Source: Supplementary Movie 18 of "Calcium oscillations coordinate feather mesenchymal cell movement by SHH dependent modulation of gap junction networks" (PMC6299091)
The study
The authors culture dorsal skin from chicken embryos, in which feather buds keep elongating outside the embryo, and examine ion channels, gap junctions, calcium signals and mesenchymal cell movement.

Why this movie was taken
It is part of the description of calcium in untreated, elongating buds. The skin is from a Hamburger & Hamilton stage 34 embryo, cut into a one-bud-wide strip and laid on its side, so the bud is seen in profile. Cells carry a virus (RCAS) expressing the calcium sensor GCaMP6s (green, brighter when calcium rises) together with mCherry (red, reference for uneven expression). Left panel: green and red merged. Right panel: GCaMP6s/mCherry ratio in pseudocolour, blue low and red high. Anterior and posterior are not labelled in the frames. Strips were scanned about every 1.5 min; the printed clock, read as h:min:s, runs from 0 to 58 min 50 s. Scale bar 50 µm.

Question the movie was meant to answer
Does the calcium level in the bud vary over time, and if so where and on what time scale?

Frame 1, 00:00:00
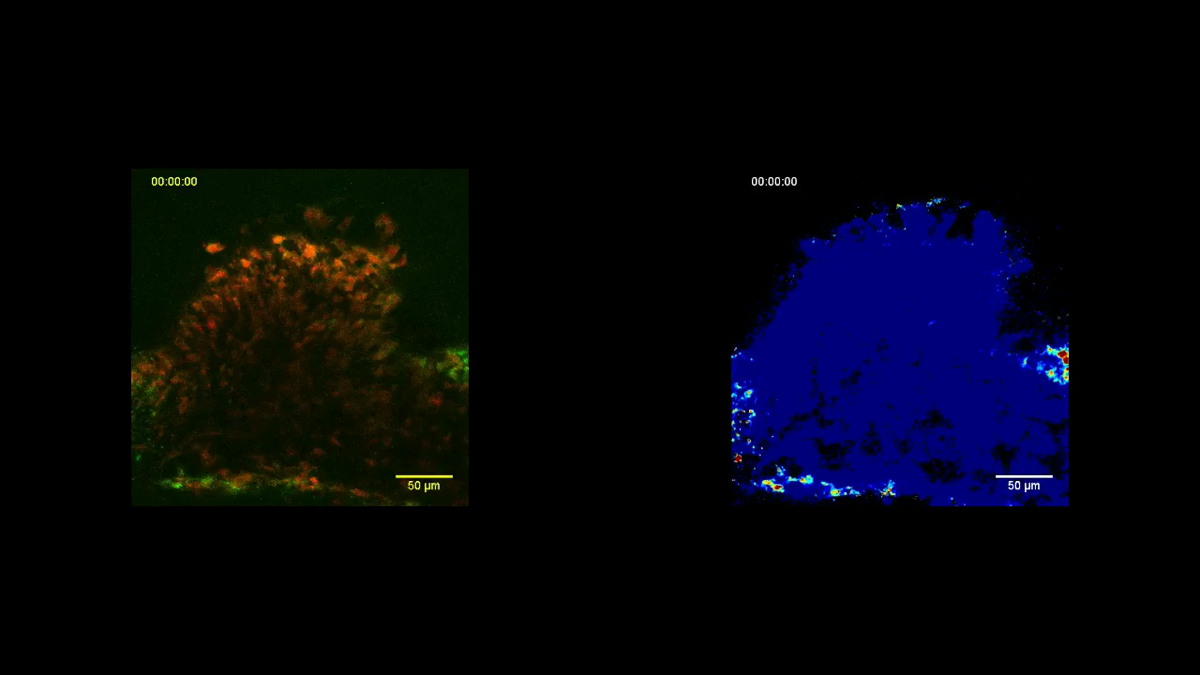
A feather bud is an outgrowth of embryonic skin, with a mesenchymal core under a thin epithelium. The two layers exchange signals that keep the bud elongating, partly through proliferation and directed movement of the mesenchyme. Mesenchymal cells keep cytosolic calcium low by pumping it out or into the endoplasmic reticulum. Opening channels in the plasma membrane or stores raises it briefly, and gap junctions can let neighbours share the signal. Calcium can in turn act on actomyosin and adhesion, so coordinated rises could plausibly influence movement. The experiment asks whether an undisturbed bud produces such rises; scans 1.5 min apart can follow changes lasting minutes but may miss or undersample shorter ones.

At the start the bud core is quiet. It already stands well clear of the flanking skin, and mCherry shows many labelled cells, brightest near the tip, yet the GCaMP6s/mCherry ratio sits at the bottom of the display almost throughout, apart from one faint speck inside. That means low relative calcium, not none. High ratios are confined to the flanking skin and the strip's base. Those cells may be active, or stressed by cutting; weak mCherry could also inflate their ratio. One frame cannot tell these apart.

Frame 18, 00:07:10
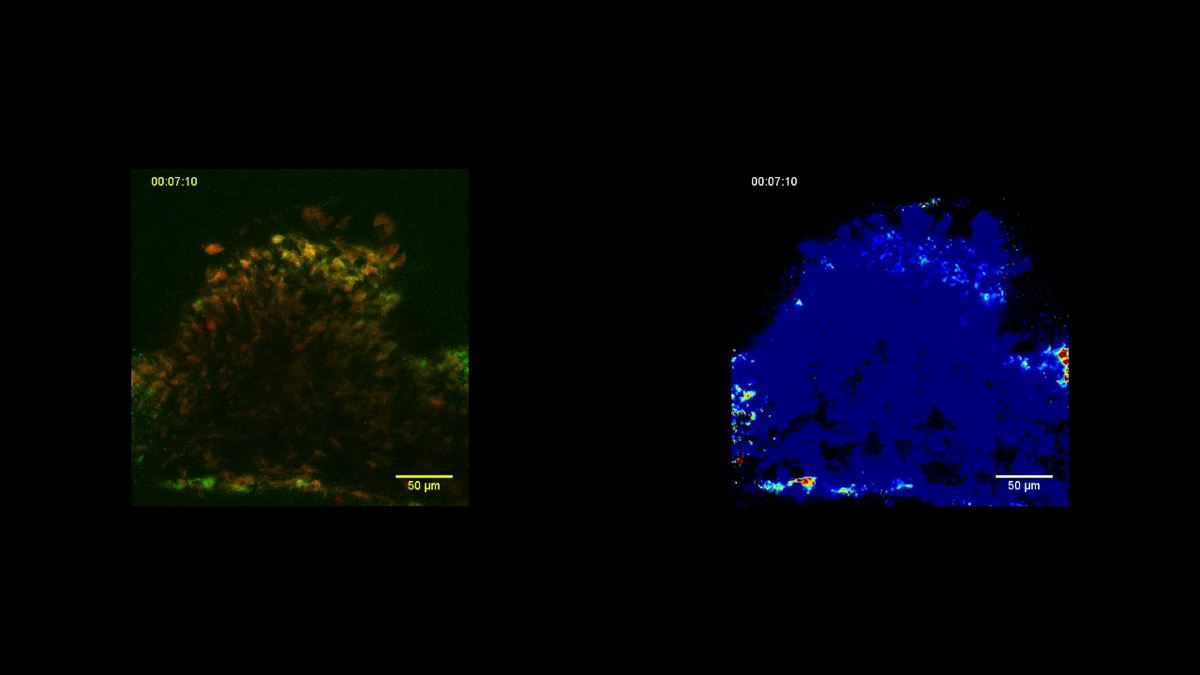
The distal mesenchyme has left its resting state, and calcium is rising across a group of cells under the tip and down one flank. The first weak rises appear along that flank within about 1.5 min. Scattered cells beneath the tip join over the next scans, and by about 6 min they form a patchy band that persists at 7 min. Most reach only modest ratios, and the brightest spots shift between scans. The proximal core stays low and the opposite flank nearly so.

This gradual, mosaic recruitment looks less like one sharp wavefront than many cells becoming active within a shared zone. Calcium entry or store release, perhaps coordinated through gap junctions, could drive it, but brief unsynchronised spikes sampled this sparsely could look similar. mCherry dims by roughly 15% across the whole field, which inflates the ratio. GCaMP6s in the same cells, however, climbs by about half above background while the outermost cells, probably epithelium, hold steady, so most of the rise is calcium. The active flank is the steeper one. In another stage 34 bud of this study, high potassium raises calcium most in the posterior mesenchyme, which there lies along the steep flank; this flank is therefore probably posterior, though the frames do not label it.

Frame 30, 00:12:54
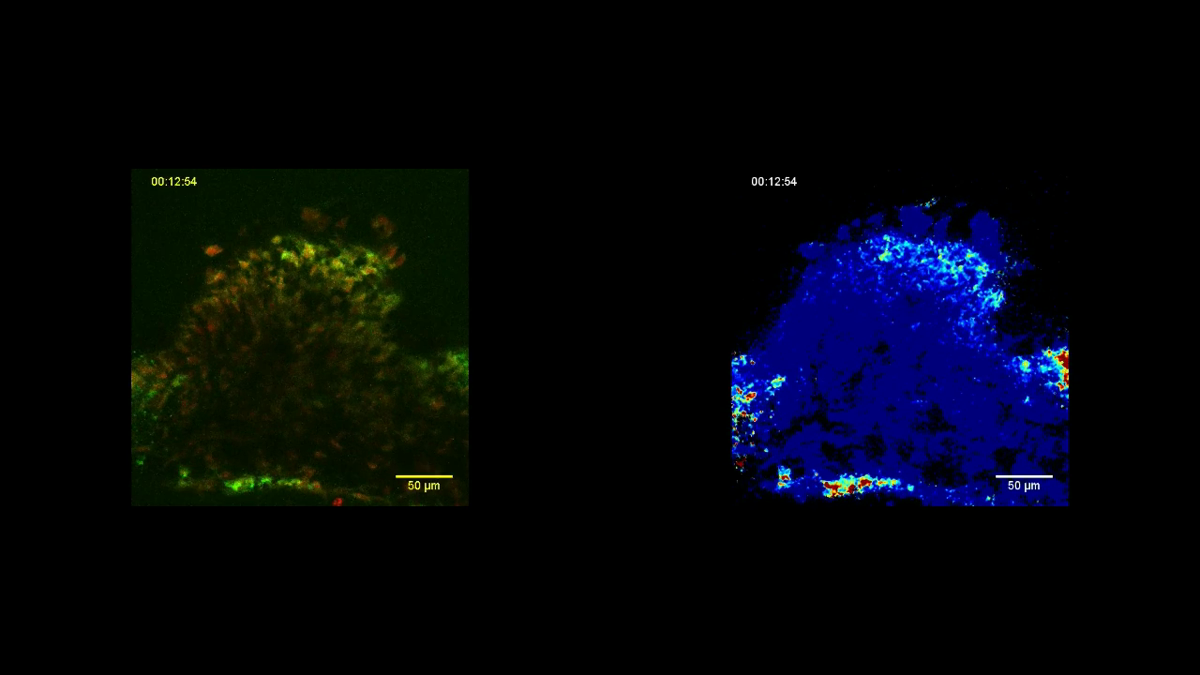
The distal response is still building: mesenchymal cells under the tip raise their calcium further, and more cells join farther down the same flank. The patchy band fills in from scan to scan, reaching mid-range ratios by 12:54. From about 10 min, weak activity extends a few tens of micrometres toward the base, while the opposite flank and most of the core stay low. mCherry has by now dimmed by about a quarter across the field, so the ratio exaggerates the change, but GCaMP6s in the distal cells has itself about doubled above background.

Several patches, notably one on the flank, remain active in every scan, so calcium there is either held up or spiking repeatedly for minutes; isolated, random spikes now seem less likely. The spread is slower even than the slow intercellular calcium waves of fly wing discs, which travel at roughly 0.5 to 0.8 µm per second [PMC4980486]. Shared excitability, perhaps through gap junctions and repeated calcium entry, would fit, but neither is tested here.

At the strip's base, high-ratio cells switch on and off between scans, with GCaMP6s brightening too. Real transients therefore probably contribute there, though cutting may have provoked them.

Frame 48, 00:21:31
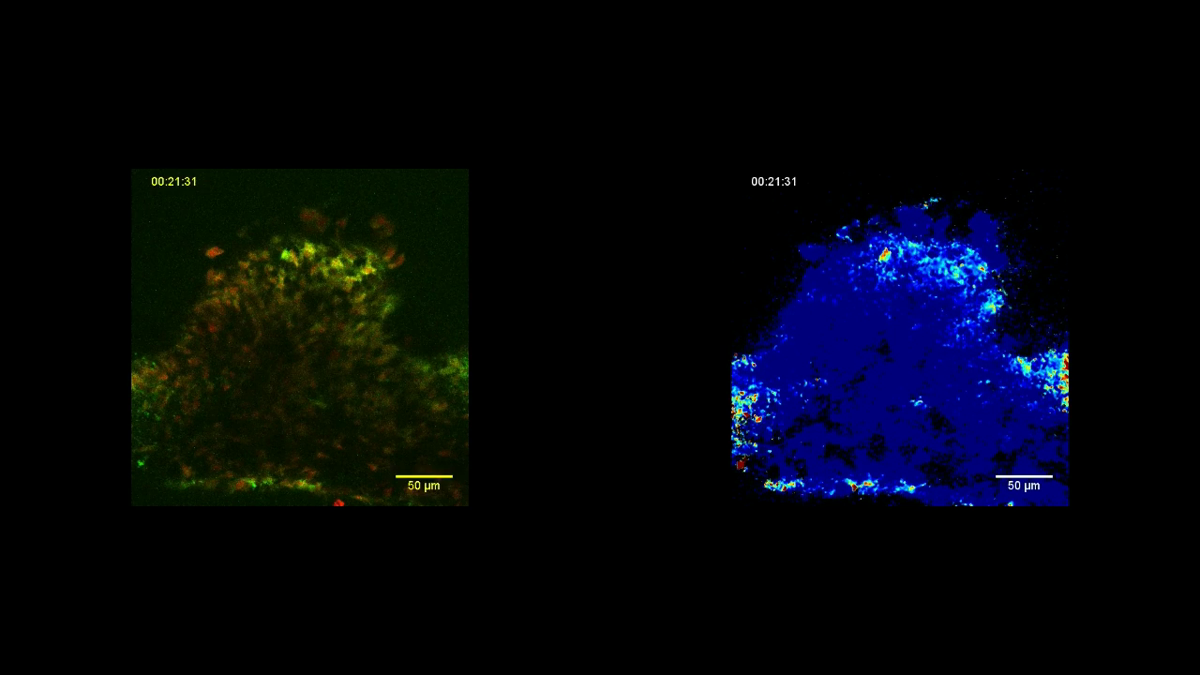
The distal mesenchyme has reached a plateau: GCaMP6s there stays at about twice its starting level above background, and the active zone largely stops expanding. The response peaks around 14:21, when several cells flare and one flank patch reaches the top of the ratio scale, then falls back by the next scan. That brief surge on a lasting elevation suggests individual cells spike while the group stays active. One cell or small cluster beneath the tip remains high from 14:21 through 21:31, whereas its neighbours fluctuate at modest ratios. Entry and release are probably roughly balanced by pumping across the zone, although repeated spikes between scans could give the same average.

A small cluster deep in the core switches on clearly at 14:21 and persists. It is isolated from the distal zone, so calcium there probably rose locally, though a shared trigger for the same scan is possible. Most of the core and the opposite flank stay at the bottom of the display. GCaMP6s has nevertheless brightened somewhat on the opposite flank too, so the display makes the response look more one-sided than it may be.

Along the base, the strongest activity jumps about 40 µm between 12:54 and 14:21, to a site that had already fired several times before, then fades by 17:13. Fixed sites firing in turn fit this better than one signal travelling along the row.

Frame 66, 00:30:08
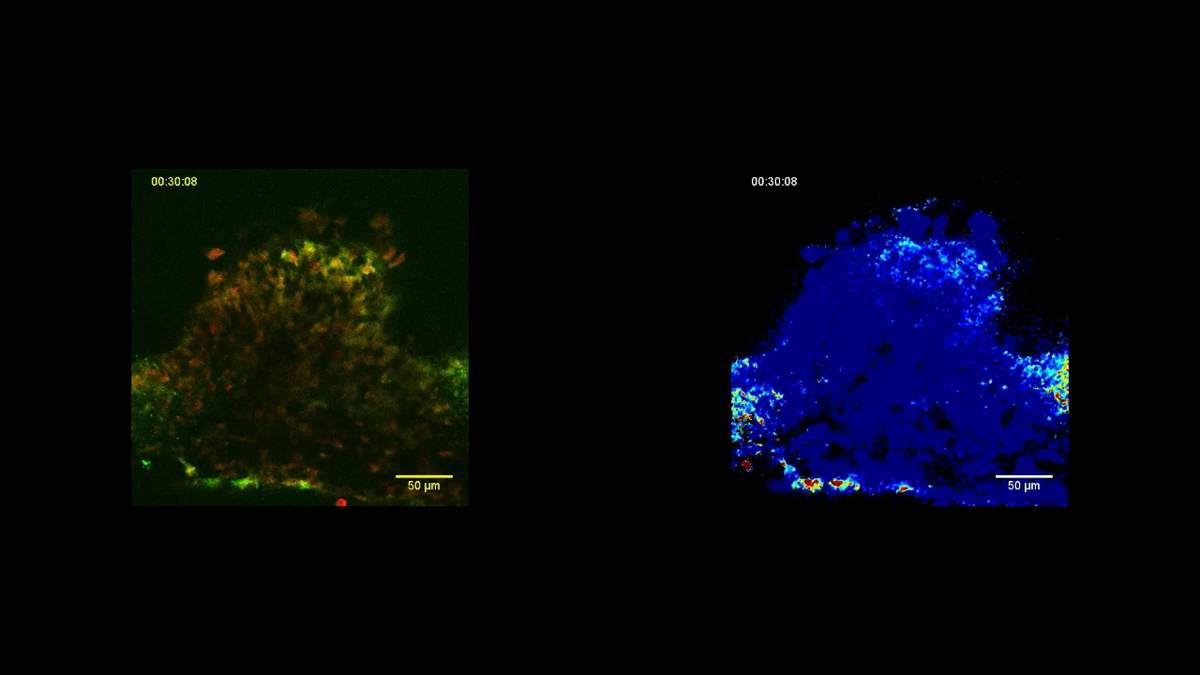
Calcium in the distal mesenchyme eases off, but probably less than the ratio suggests. Between 21:31 and 30:08 its ratios slip from mid-range to mostly low, while the active zone keeps nearly the same outline under the tip and down one flank. GCaMP6s there falls by only about a tenth above background, whereas mCherry brightens again across bud and skin, undoing part of its earlier dimming. A change in the reference across the whole field is not calcium, so part of this decline is probably optical. If a slow focus shift brightened both labels, the ratio would be the better guide. Removal by pumps may modestly exceed entry and release, or the cells may spike less; this sampling cannot separate the two.

Single cells stay active. The long-active cell or cluster beneath the tip dims by 22:57, partly recovers at 24:23, then fades to its neighbours' level, while an adjacent cell flares in GCaMP6s at 28:42. A small spot lower on the flank appears at 27:15 and is gone by the next scan. The isolated core cluster also fades, flickering weakly on the way.

Cells at the strip's base quieten by 27:15, then flare to the top of the scale at 30:08, with GCaMP6s brightening, and the flanking skin stays high. The base evidently runs on its own timing.

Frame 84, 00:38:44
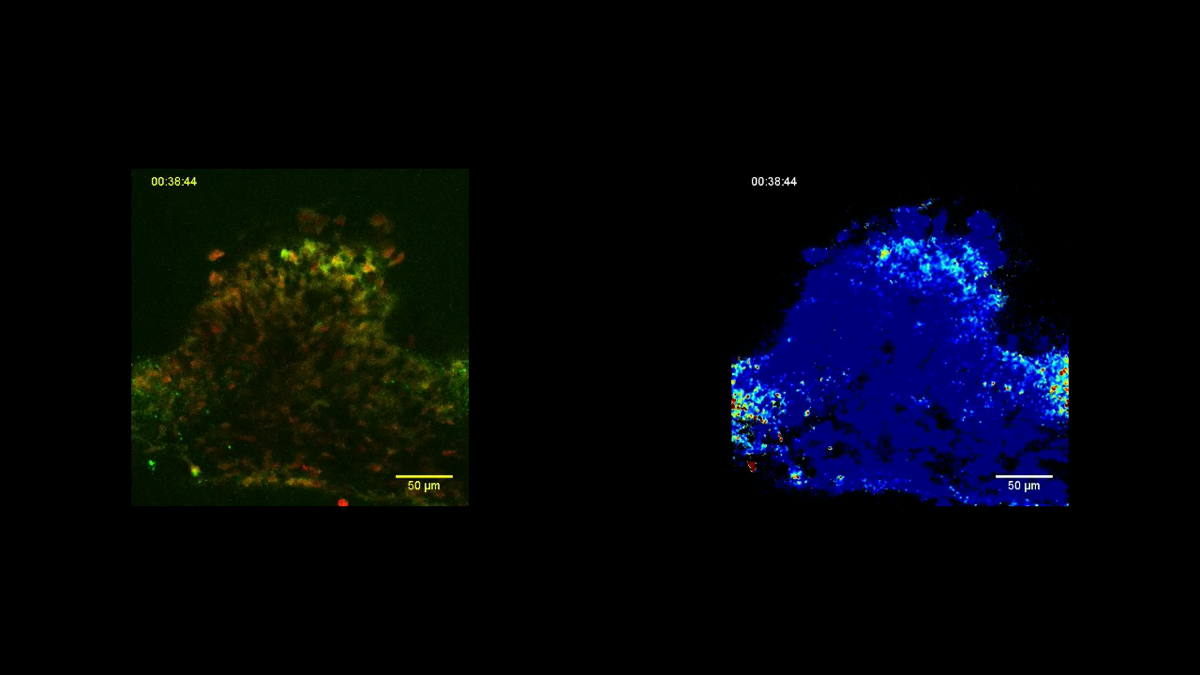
The distal mesenchyme now holds a raised, fluctuating activity, with a slight recovery in ratio. Its ratios edge up from 30:08 to 35:52, dip at 37:18 and rise again by 38:44, within much the same zone under the tip and down one flank. GCaMP6s there is still about twice its starting level above background, so calcium has not returned to rest. Entry or release probably continues in these cells, and a zone that stays put suggests a lasting regional difference in excitability or signalling, of unknown cause.

Individual cells rise and fall within it. At 33:00 a cell under the tip flares in both ratio and GCaMP6s; the flank patch also reaches a high ratio in that scan, but without a matching GCaMP6s rise, so weak mCherry there may explain it. One cell or small cluster beneath the tip is bright at 35:52, weak at 37:18 and bright again at 38:44, and its GCaMP6s follows. That favours repeated spiking over a steady hold, at least there.

Along the base, the 30:08 flare is gone by 31:34; different cells then fire at successive scans until a strong flare at 37:18, largely over by 38:44. These brief events show no matching change in the bud.

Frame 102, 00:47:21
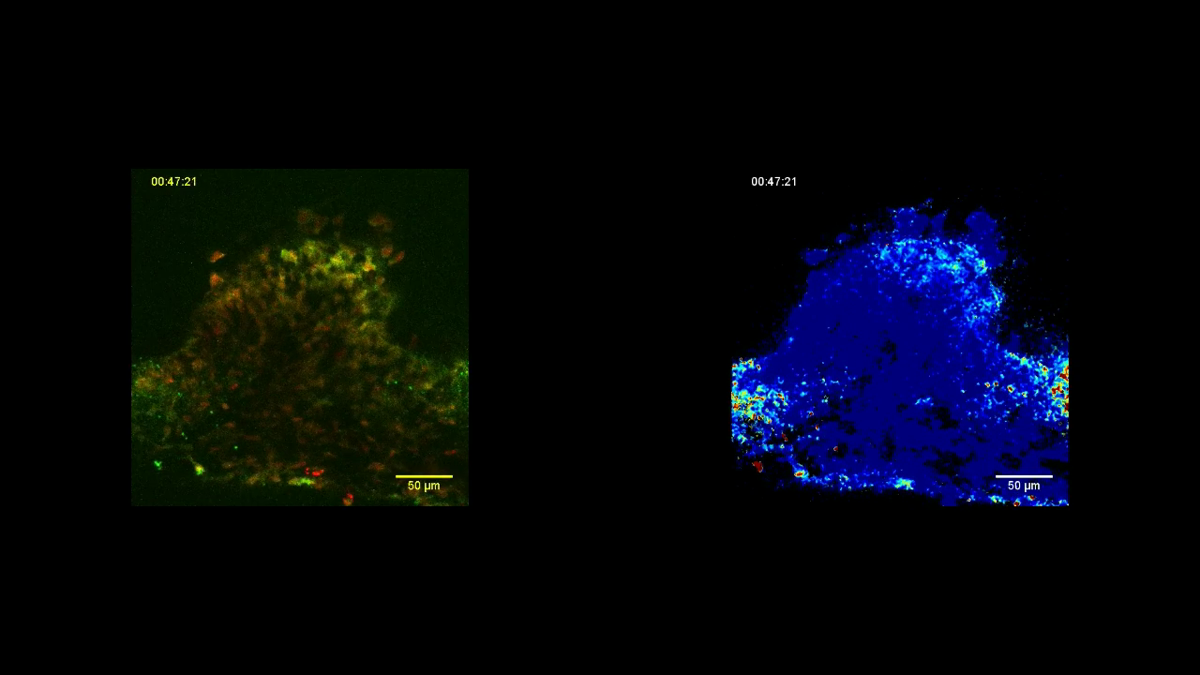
The distal mesenchyme stays in its raised, fluctuating state, and at 40:10 many of its cells brighten together. GCaMP6s rises by nearly a tenth above background under the tip and more faintly down the flank, with no matching jump in mCherry, and has fallen back by 41:36. The ratio climbs only modestly, well short of its level near 14 min, so this is a weak group surge that one scan catches. Activity then dips through 43:03 and edges back up, within the same outline. Entry or release therefore probably continues at a modest rate, offset by pumping.

Single cells still fire against this background. The bright cell or cluster of 38:44 subsides at 40:10 just as an adjacent cell flares, and at 44:29 a spot deeper under the tip flares for one scan, with GCaMP6s brightening. A small proximal core cluster is active at 40:10, 43:03 and 47:21 but nearly silent at 41:36 and 45:55, suggesting repeated transients, although sparse sampling hides their true interval.

At the base, one cell flares at 40:10 and fires more weakly, there or right beside it, at 45:55. In contrast, several spots in the flanking skin stay high in every scan, so sustained calcium, damage or weak mCherry may explain those better than signalling.

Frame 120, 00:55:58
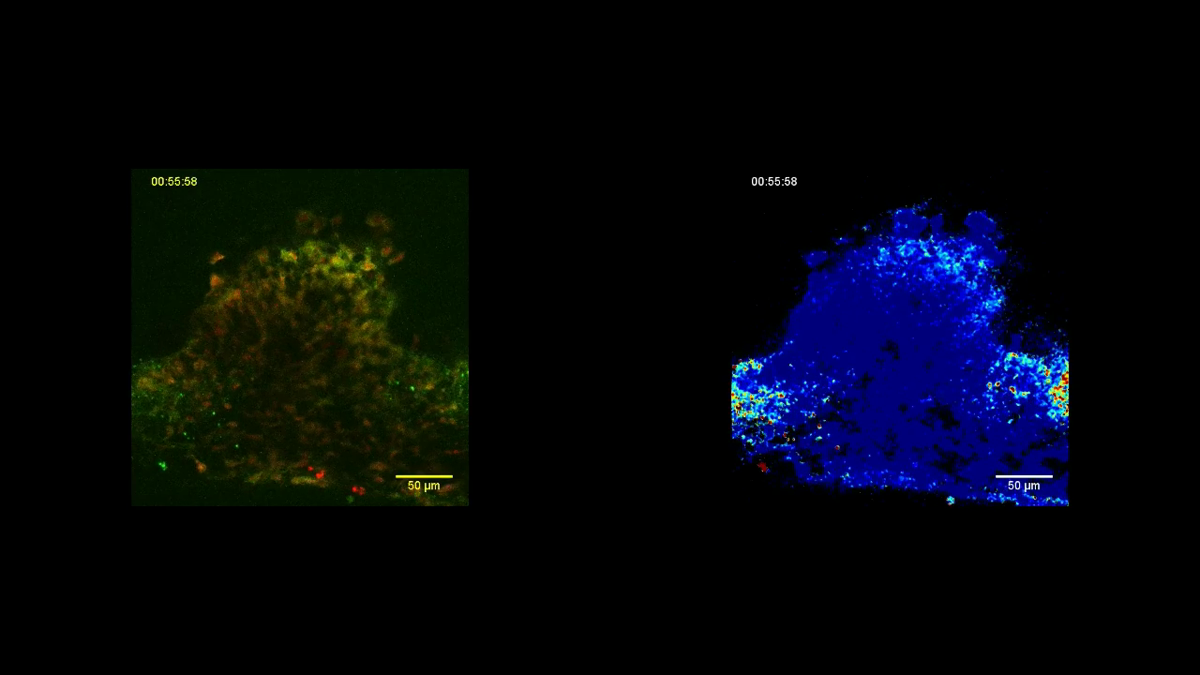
The distal mesenchyme now fires strongly as a group. From 47:21 to 53:05 it stays low in ratio and fluctuating, with only a few cells brightening at 53:05. At 54:31 calcium surges from under the tip to the flank patch, with GCaMP6s up by about a fifth above background and several cells near the top of the scale. By 55:58 it has fallen slightly below its earlier level.

mCherry barely changes, and the ratio in most of the core and the opposite flank stays low, arguing against a change in gain or focus. Such near-synchrony favours coupled cells, perhaps through gap junctions, or a shared trigger. One scan cannot distinguish simultaneous firing from a fast wave, so the slow spread before 13 min should not be taken as the signal's speed. Similar surges between scans could have been missed.

The proximal core cluster fires again at 51:39 and 54:31. It has been active in the surge scans at 14:21, 40:10 and 54:31, but also without them, so a link to the distal zone is possible rather than shown. At the base, activity shifts sideways by about 50 µm between 48:47 and 51:39, then flares again at 54:31; one coincidence with the bud does not establish coupling.

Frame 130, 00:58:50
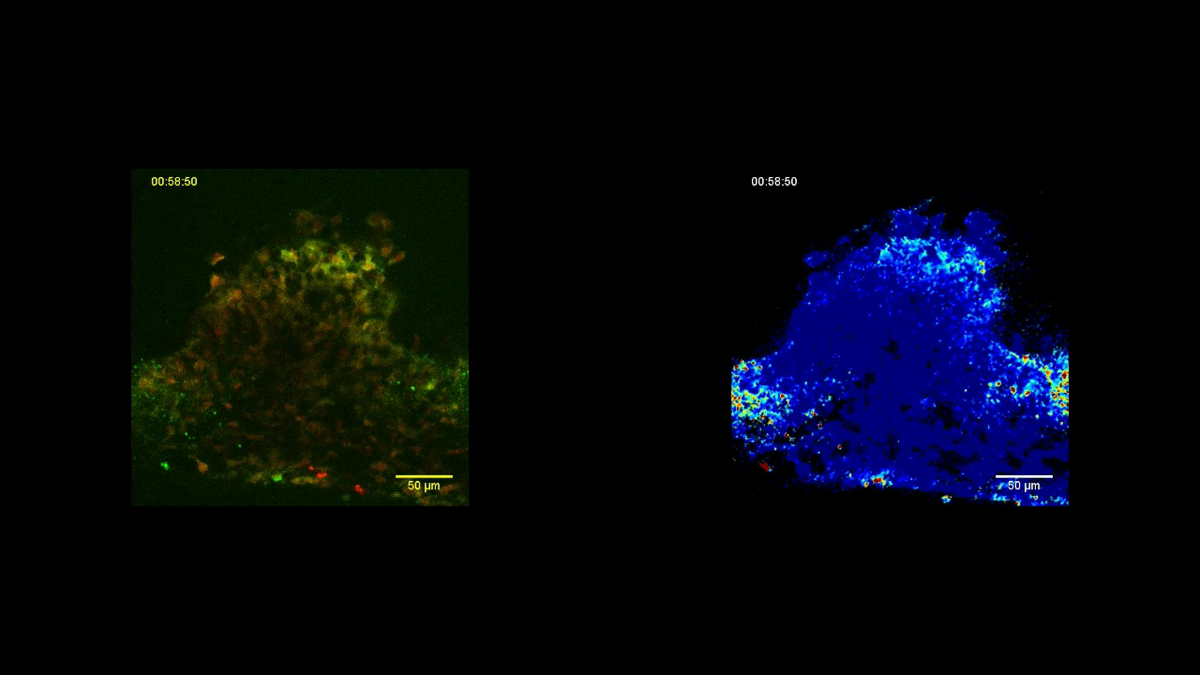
The distal mesenchyme is partly re-activating within minutes of its group surge. It stays low and patchy in ratio at 57:24, then by 58:50 many cells under the tip reach low to mid ratios and one or two spots at the flank-side edge come close to the top of the scale. The flank patch changes little, so this rise is weaker and more local than at 54:31. The recording ends here, so it could be ordinary fluctuation or the start of another surge.

Along the base, one elongated cell flares at 57:24, with GCaMP6s brightening, and is quiet by 58:50, when another site about 70 µm away fires. The bud shows no strong response to the first flare, which again suggests local control.

Over the hour, calcium does vary: it climbs for about 14 min to a raised state that GCaMP6s still shows at the end, with a later decline that looks larger in the ratio than in GCaMP6s itself. Surges and spikes lasting one or a few scans ride on top, mainly in a fixed distal and one-flank zone. Their cause, and any effect on movement, remain untested here.

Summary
The feather bud's mesenchymal cells keep cytosolic calcium low by pumping; channel opening or store release raises it, and gap junctions can share the signal. Here the bud began almost silent at 00:00. Within about 7 min, cells under the tip and down the steeper flank had raised their calcium, and this response spread slowly and unevenly until about 13 min. It peaked near 14:21 and held a plateau to about 21:31, with GCaMP6s about twice its starting level above background. The ratio then fell by 30:08, but GCaMP6s itself fell only about a tenth while mCherry brightened again across the field. The zone stayed active to the end, with single cells or small clusters flaring for one or a few scans. Many of its cells brightened together at 40:10 and, more strongly, at 54:31, each time falling back by the next scan; a partial rise followed at 58:50. Most of the core and the opposite flank stayed at the bottom of the display, apart from small core clusters. Cells at the strip's base and in the flanking skin were active too, mostly on different timing. Entry, release and coupling are probable contributors, but none was tested.

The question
Yes, calcium varies over time. The main site is the distal mesenchyme and one flank, probably the posterior one: in another stage 34 bud of this study, high potassium acts most on posterior mesenchyme along the steep flank. Two time scales appear: a climb over about 14 min to a lasting raised state, and surges or spikes lasting one or a few 1.5 min scans. The climb and the surges at 14:21, 40:10 and 54:31 show in GCaMP6s itself. The half-hour rise and fall in ratio is less certain, because mCherry dimmed by about a quarter across the field by 15 min and then partly recovered. The movie answers clearly that calcium varies and mainly where in this bud, but only partly on what time scale. Sampling hides faster events: in another stage 34 strip scanned every few seconds, a cell flares for about half a minute. One slow rise shows no period, and one unlabelled bud cannot show how general this is. The display floor may also hide weaker changes, since GCaMP6s brightened somewhat on the opposite flank.

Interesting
The active zone's outline outlasts large changes in its activity. Its cells may share a lasting excitability, from channels, coupling or local signals. In chick skin, connexin 43 appears in the distal bud mesenchyme just after stage 34, and dye loaded between buds at stage 34 does not enter them [PMC11161087]; this would fit coupled firing in the distal zone and separate timing in the base. I am fairly sure of the pattern here, not the cause. Map channels and connexins in oriented buds, then block each during imaging.

The slow rise starts as recording begins, from near silence, while mCherry dims everywhere. The rise could be spontaneous, or provoked by cutting, handling or laser light; I cannot tell. Let strips rest for different times, vary laser dose, and compare with uncut skin, plotting each label separately.

The flanking skin's high-ratio area grows on both sides between 00:00 and 58:50, while base cells fire briefly and the same sites fire again. GCaMP6s in the flanking skin roughly doubles above background, so fading mCherry is not the main reason. It may reflect wound stress or normal skin activity. I am fairly sure of the spread and unsure of its meaning. Add a viability dye, and image faster with gap-junction or purinergic blockers.

